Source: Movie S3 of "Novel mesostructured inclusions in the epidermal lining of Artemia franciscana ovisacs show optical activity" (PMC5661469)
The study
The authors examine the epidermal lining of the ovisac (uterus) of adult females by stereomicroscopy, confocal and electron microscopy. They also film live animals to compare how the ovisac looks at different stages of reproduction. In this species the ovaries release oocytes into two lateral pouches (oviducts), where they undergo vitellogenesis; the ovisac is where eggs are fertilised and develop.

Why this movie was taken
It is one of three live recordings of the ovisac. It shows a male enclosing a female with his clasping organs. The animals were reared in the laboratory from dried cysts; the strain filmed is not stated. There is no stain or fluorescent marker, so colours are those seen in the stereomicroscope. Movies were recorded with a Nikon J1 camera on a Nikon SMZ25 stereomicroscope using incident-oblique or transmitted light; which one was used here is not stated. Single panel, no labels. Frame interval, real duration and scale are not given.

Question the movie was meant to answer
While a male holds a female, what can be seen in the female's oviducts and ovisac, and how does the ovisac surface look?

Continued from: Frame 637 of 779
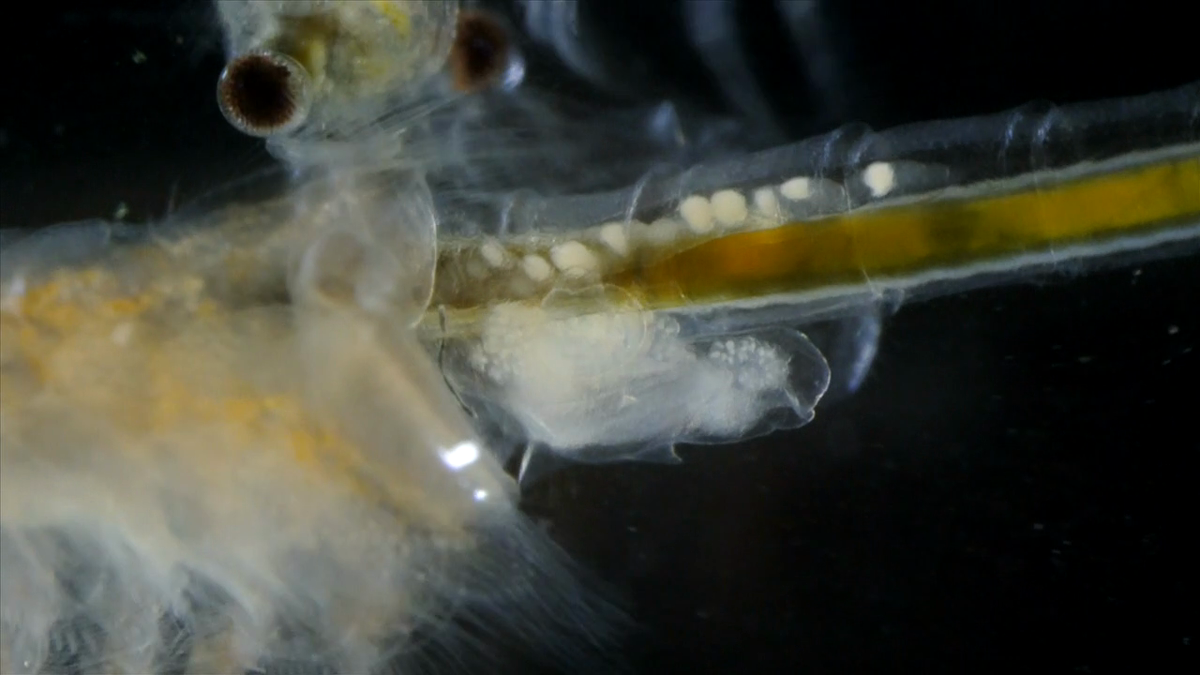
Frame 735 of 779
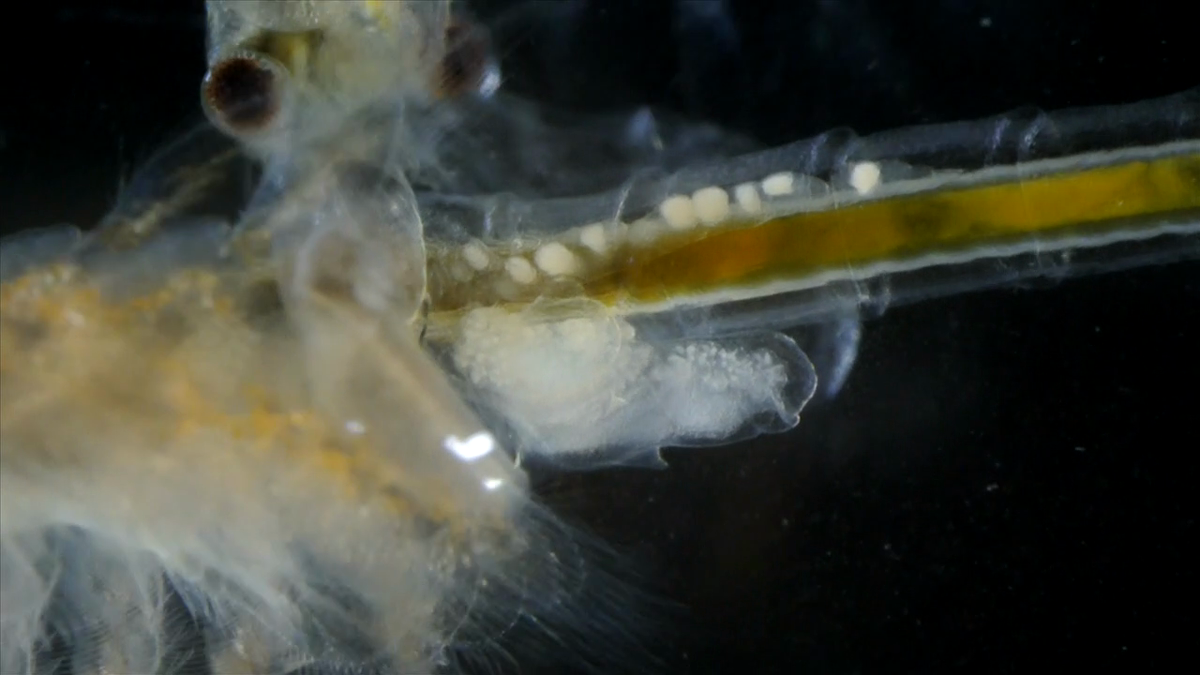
The ovisac finishes its contraction and runs through one more full cycle in the same order, ending in recovery. The rear gland cluster, first held near the tip, rounds up and slides forward, leaving clear space toward the tip, then spreads into a grainy band. It then draws together, and a second pull toward the tip brings back the oblique streaks and drags lobules out from the rear of the front mass. Again the cluster moves forward while compact, then spreads. The two contractions begin about 55 frames apart, somewhat sooner than the previous spacing of about 66, so the wall-muscle rhythm is repeatable but not fixed; it may stir secretion or fluid.

The male's clasper covers and exposes the spine about seven times over the same interval, in contraction and in spreading alike, so the sac does not follow its strokes.

The clear dome looks taller and narrower in contraction and broader in recovery, which would fit a flexible pouch wall pressed by the sac, though tilt could contribute. No yolky oocyte enters it and the row keeps its order, so even a repeatable cycle is not visibly transferring eggs.

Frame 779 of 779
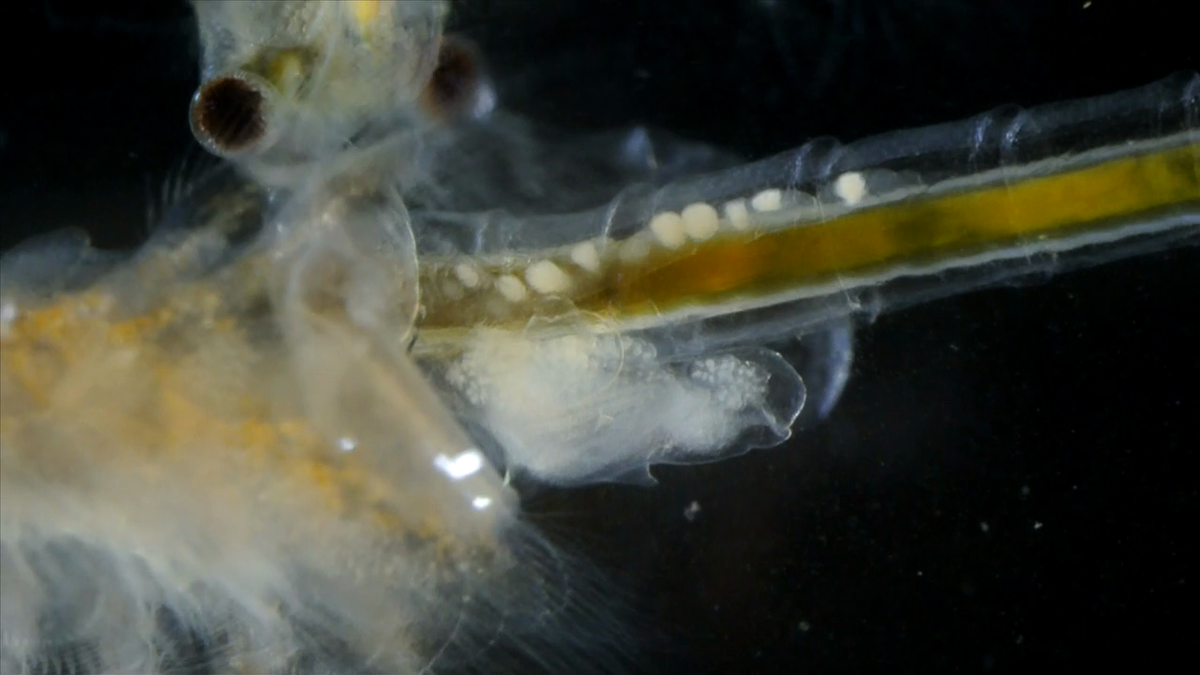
The ovisac finishes recovering and contracts once more as the recording ends. The rear gland cluster, a spread grainy band at first, draws in to a rounder clump that leaves clear space toward the tip and holds it for some time. Late on it pulls quickly toward the tip into a tight, lobed rosette, while oblique streaks sharpen across the middle and lobules are drawn out behind the front mass. This contraction begins about 82 frames after the one before, the longest wait yet, so the wall-muscle rhythm has slowed or paused before firing again.

The male's clasper rocks over the spine about four times meanwhile, on its usual beat, and the rosette starts with the spine exposed. The longer wait of the sac without any change in the clasper's beat again favours the sac's own rhythm over tugging.

The female's abdomen rocks and ends tilted slightly toward her back, but the dark food patch keeps its place beside the rearmost oocyte. Clear compartments remain beside and behind the last yolky oocytes, supporting an ovary. Their order is unchanged to the end and none enters the clear dome, so this clasp shows a rhythmically active sac without visible ovulation or egg transfer.

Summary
The male holds the female with his second antennae from frame 1 to 779, in a clasp thought to guard her until she can be fertilised. Beneath her gut, the ovisac contracts and recovers rhythmically: 13 contractions begin, at about frames 13, 69, 121, 179, 243, 311, 375, 441, 507, 569, 635, 689 and 771, spaced 52–82 frames and on average 63. In each, the rear tissue, probably shell gland, is pulled toward the tip into a rosette within a few frames, as oblique streaks sharpen and lobules are drawn from the front mass. It usually eases forward while still compact, then spreads into a grainy band. Wall muscles probably drive this. The clasper rocks against the sac about 57 times, once every 13–14 frames, and contractions begin at no consistent point in that stroke. Its rhythm matches the female's limb bristles rather than the male's limbs, which beat about every 11 frames. A weak mechanical influence is not excluded. The contractions may stir fluid or secretion. Opaque, apparently yolky oocytes keep their order beside the gut throughout, and none is seen entering the clear dome or sac.

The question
The movie answers partly. The ovisac has a thin, transparent, mostly smooth outer wall with small pointed projections, and no glittering flakes are seen on it at any time. In the companion recording of a female with her first eggs (Movie S2), coloured flakes are obvious over the sac, so their absence here fits a stage before eggs enter, though light and angle may differ. Inside lie a dense whitish front mass and finely lobed rear tissue, with no separate eggs visible (frames 1, 235, 443, 557, 779). The dense mass could conceal contents, and the internal lining cannot be separated from gland tissue at this resolution. In Movie S2 a dark red-brown body occupies the place of the rear tissue, supporting a fixed organ rather than loose eggs. A clear dome over the front mass, best outlined at 235, may be an oviduct pouch without visible yolky oocytes. The cream oocytes lie beside the gut, more probably in an ovary, where most yolk loading is described (PMC11392275). Movie S1, labelled as early yolk loading in the oviduct, shows similar cream cells beside the gut, so the authors may call this stretch oviduct. One clasped pair cannot show what clasping itself changes.

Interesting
First, the rear tissue moves forward before spreading, so separate muscle bands may relax in sequence. I am confident of the rhythm, moderately so of this order, less of the cause. Timed side-view filming of clasped and unclasped females, followed by phalloidin staining of the muscle in fixed sacs, would test it and show whether clasping alters the rhythm.

Second, the oocytes differ in size and opacity, with fainter ones among the cream ones (frames 235, 443) and clear compartments behind the last. Yolk loading may be asynchronous, or some oocytes may be leftovers being resorbed. The difference is clear, but depth could exaggerate it; yolk staining and electron microscopy would distinguish these.

Third, the clear dome looks taller in contraction and broader in recovery (637–735), suggesting a flexible pouch pressed by the sac. Confidence is low because the difference is small and tilt could contribute. Dye filling or confocal sections could identify it, and filming through ovulation would show whether contractions help move eggs.

